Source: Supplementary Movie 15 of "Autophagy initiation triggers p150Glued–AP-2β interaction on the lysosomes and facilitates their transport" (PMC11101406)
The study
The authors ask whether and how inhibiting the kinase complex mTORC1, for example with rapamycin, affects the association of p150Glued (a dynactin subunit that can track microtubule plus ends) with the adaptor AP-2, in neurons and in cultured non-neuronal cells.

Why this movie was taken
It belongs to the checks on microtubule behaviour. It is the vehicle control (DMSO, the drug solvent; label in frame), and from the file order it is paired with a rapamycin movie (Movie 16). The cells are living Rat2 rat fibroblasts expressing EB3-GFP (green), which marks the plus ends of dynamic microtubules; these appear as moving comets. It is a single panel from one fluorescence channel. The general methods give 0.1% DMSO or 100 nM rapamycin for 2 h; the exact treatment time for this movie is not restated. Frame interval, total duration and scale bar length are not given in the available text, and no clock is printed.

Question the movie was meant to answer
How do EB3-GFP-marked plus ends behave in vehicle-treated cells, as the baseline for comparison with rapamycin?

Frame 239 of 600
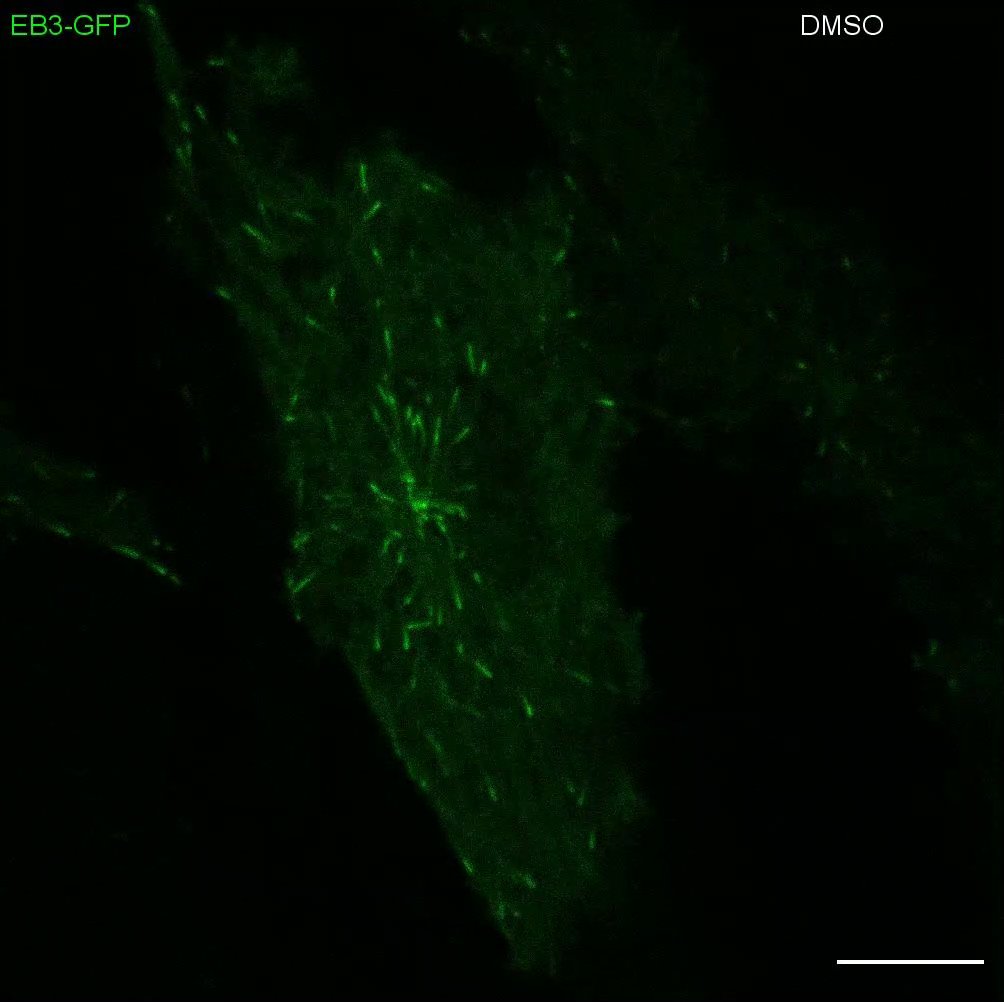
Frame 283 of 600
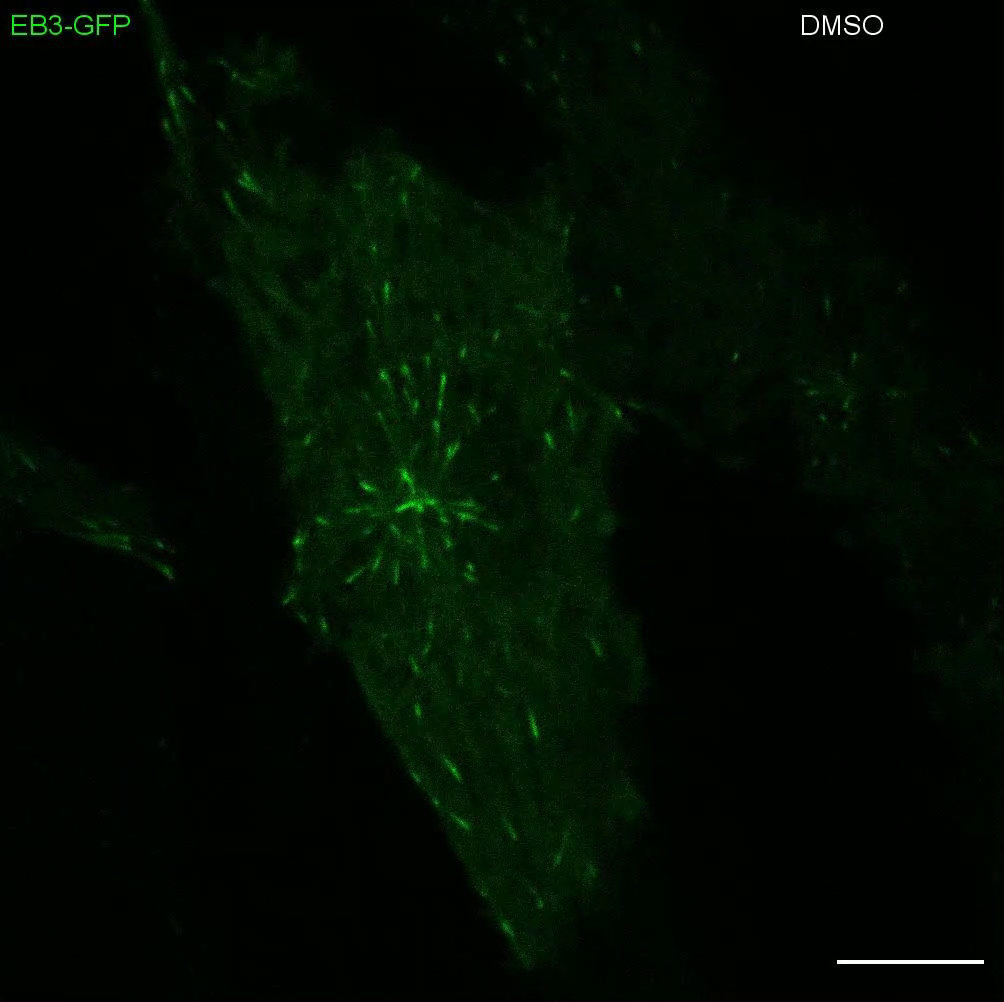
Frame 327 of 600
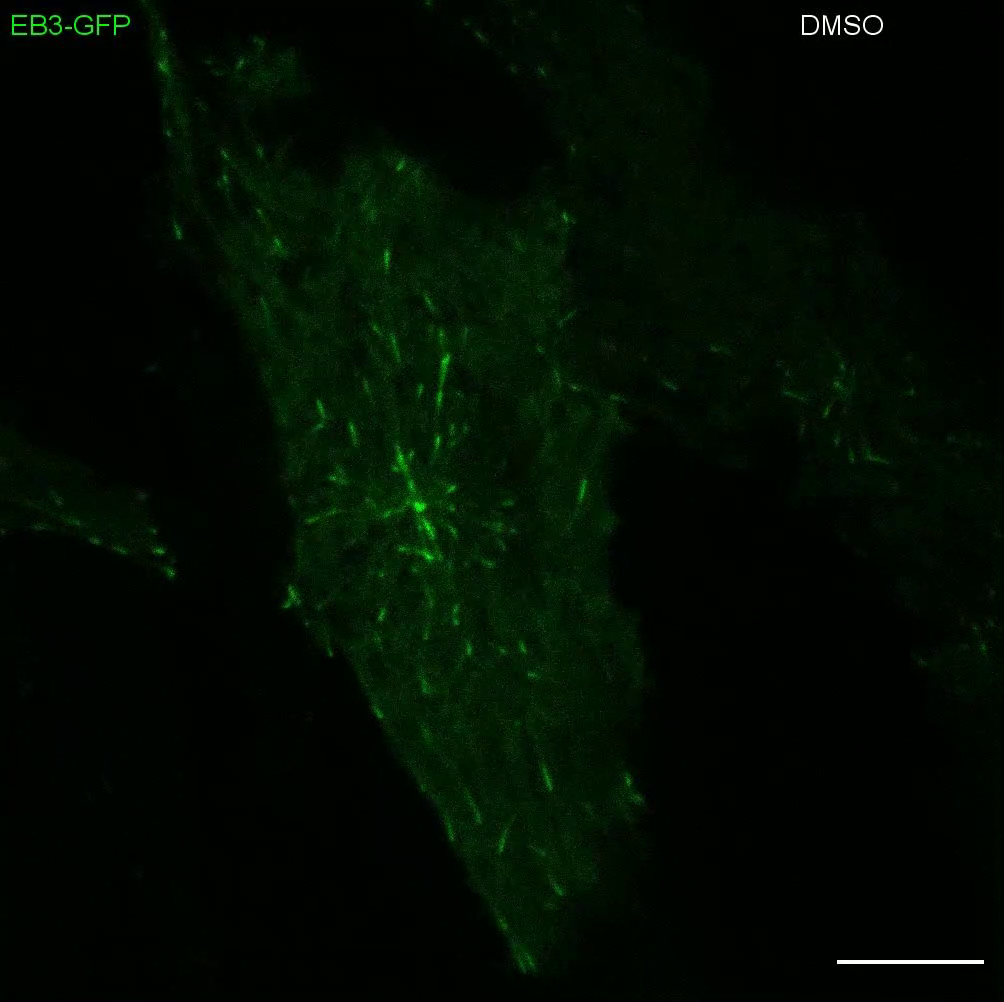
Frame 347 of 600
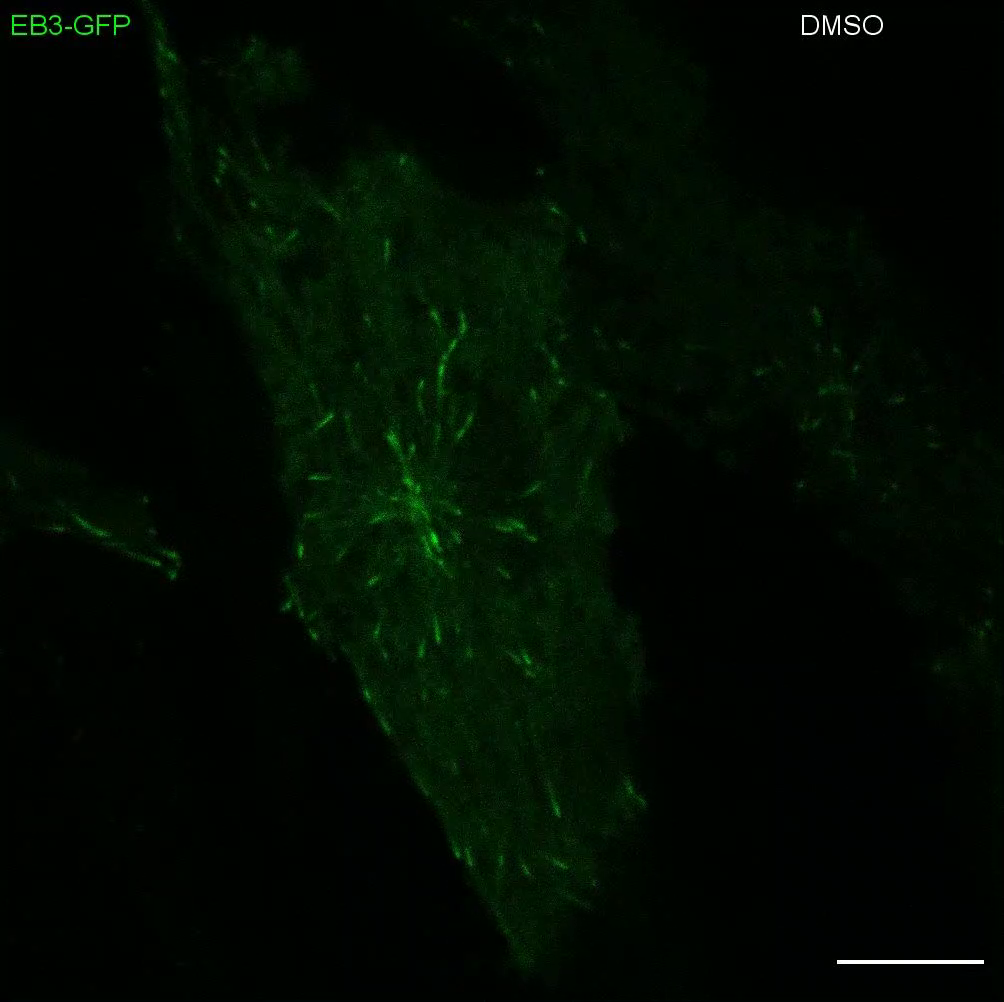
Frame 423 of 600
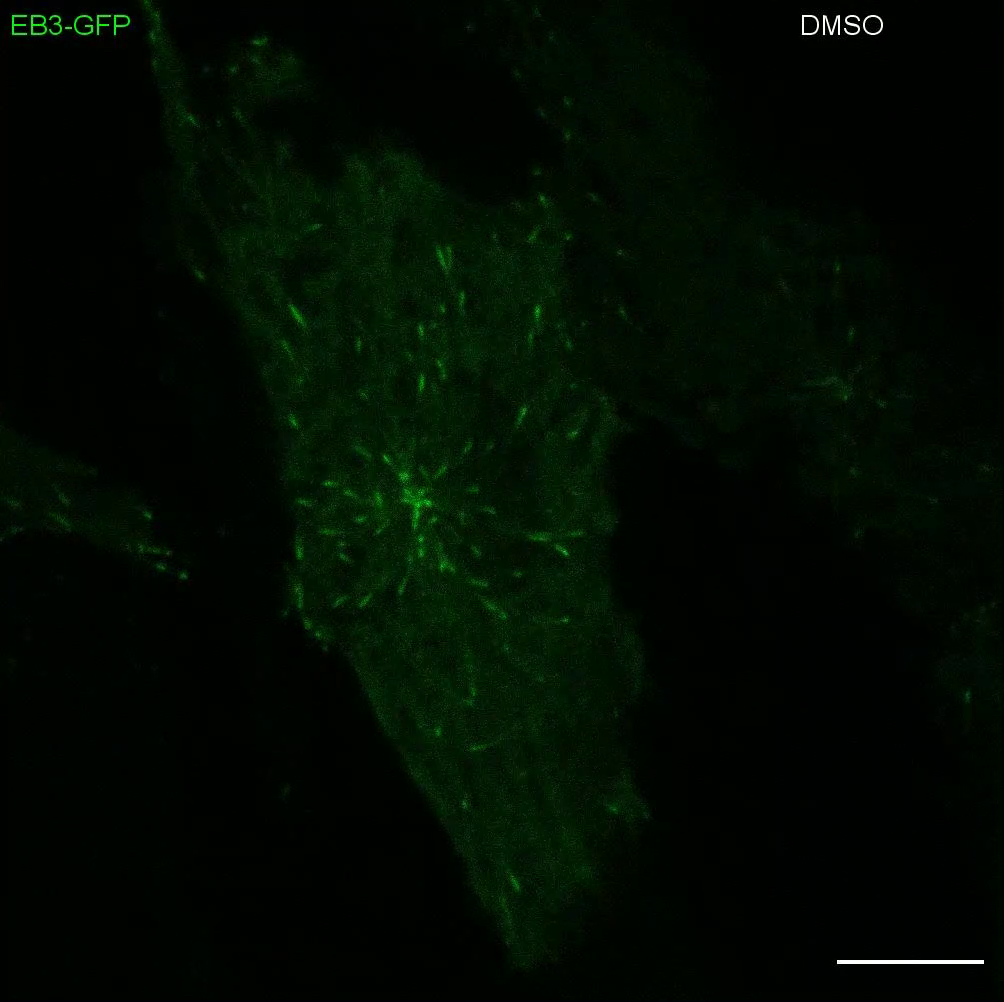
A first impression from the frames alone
One growth track keeps a very long EB3 streak for about 165 frames and advances at near-normal pace, then kinks and splits. Seen: EB3-GFP forms a streak that becomes several times longer than ordinary comets (over half the scale bar by eye around frames 325-327). It is beaded at times, bends toward the opposite flank and forks (342-359), makes a kink (376-393) and ends as a close pair (411-428). The notes called it slow between neighbouring frames, but by eye its leading end covers about one scale-bar length between 257 and 423, near the typical pace for this cell. Known: comet length rises with growth speed and with slower maturation of the EB-binding lattice. Inference: a normal pace with a much longer EB zone argues against fast growth of one end. It favours several ends following one bundle or curved track, or a local stretch of lattice that matures slowly. The kink suggests a guided path rather than free straight growth. Such persistence stands out beside the rapid turnover elsewhere.

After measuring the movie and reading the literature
Long EB3 streak is several comets queued together
In one rat fibroblast, what looked like one very long growing microtubule tip is best explained as three or four ordinary growing tips following one another along nearly the same line and then parting at a fork.

In a vehicle-treated Rat2 fibroblast, growing microtubule ends marked by EB3-GFP fan out from a bright hub. The first reader saw one of these ends keep a very long streak for about 165 frames, then kink and split, and suggested either several ends following one track or lattice that matures slowly.

What is missing comes first. There is one streak in one cell and no label for the microtubule body, so why the ends line up is untested. A fit of one comet with a freely stretched tail was not run.

The streak is real: at frame 319 it is 5.3 µm long, the only one of 5,494 objects outside the hub above 70 px; the median is about 0.9 µm. It is very probably not one end. Kymographs show three parallel fronts, followed by a fourth, with gaps visible at frames 304-308. An ordinary comet is 0.88 µm wide at half height with a 0.5 µm tail. One such comet explains less than half of the profile in 8 of 9 frames; four explain at least 89% in 8 of 9. More comets always fit better, so this supports the kymograph rather than replacing it. The worst frame is 315, where the streak is evenly lit (80% with four). Speed is usual: about 0.17 µm/s against a cell median of 0.16. The split is comets parting: the leader goes left, the next goes right round a bend.

So the reader's first alternative, several ends, is supported; slow-maturing lattice is not. A shared bundle is open. The streak holds the two most-followed tracks, though the top one may join several comets, and over 410 tracks following is no more than in rotated or time-shifted controls. One of three other movies (siCTRL) has a streak over 70 px; rapamycin and nocodazole have none.

One detail is less ordinary: at frames 310-322 signal moves from the third comet to the second at 0.7-1.0 µm/s, while tracked comets never exceed 0.6. Transport of a microtubule is possible and a related kind is known (PMC4790857), but a comet coming into focus would look similar.

The source paper shows this cell in Fig. S7A and plots run length, speed and track number in S7 B-D, without mentioning the streak. The nearest paper, PMC8606533, already describes merging of close EB-3 comets as a tracking problem. What remains new is only this example. The finding is ordinary; a kymograph with a tubulin label would settle the bundle question.

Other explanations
(1) One end with a very long EB zone, or slow-maturing lattice: about 4%. Against: separate fronts and gaps, low single-template R2. For: frames 313-318 look evenly lit and fit worst; a free-tail fit was not run. A mildly longer tail on one of the comets is not excluded.

(2) Chance alignment of neighbouring radial comets: about 45% as the reason they line up. For: follower counts lie within both nulls. Against: successive comets go round the same bend.

(3) Compression or display artefact: about 1%. Frame differences bump only near frames 297 and 329, likely keyframes; the streak persists across them. Codec smearing could soften gaps between comets.

(4) Motor-driven sliding or buckling, explaining only the quick transfer at 310-322 and possibly the later bend: about 20%. For: 0.7-1.0 µm/s is motor-like and above tracked speeds. Against: one event, no lattice label; a comet coming into focus or a faint end filling the gap would look similar.

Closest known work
Nearest, PMC8606533 (opened, passages): EB-3 comets in cultured HT1080 cells; comet length follows growth speed, decoration time about 2 s, and tracks of closely spaced tips collide because their Airy disks overlap and must be separated. Same: nearby tips merge into one object. Left as new: only this example of a queue that forks, in a Rat2 cell.

PMC4790857 (opened, passages): in LLC-PK1 cells, bends form by plus-end-directed transport of segments against transient pinning points, attributed to dynein (model speed 0.8 µm/s). Closest to the quick transfer and later bend; it has a lattice label and bleach marks, which this movie lacks.

PMC7394546 (abstract only): plus ends guided by kinesin-2 in Drosophila neurons.

PMC7018511 (abstract only): slower GTP hydrolysis extends GTP caps, the mechanism behind the rejected rival.

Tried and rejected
Rejected: a single ordinary comet; splice, repeat or keyframe artefact; streak unique to this cell (siCTRL has a longer one); cell-wide track following above chance (both nulls).

Limits: a free-tail single-comet fit and a component-number penalty were not run. The template is the median of all tracked comets, averaged over ±1 px, while the fitted profiles are maxima over ±5 px. A three-movie tracking run returned no output, so speeds come from this movie only. The tracker (link limit 5 px per frame, 1.1 µm/s) can swap identities inside the streak, so the kymograph was used there. The fixed kymograph path makes a comet that leaves it look stalled.

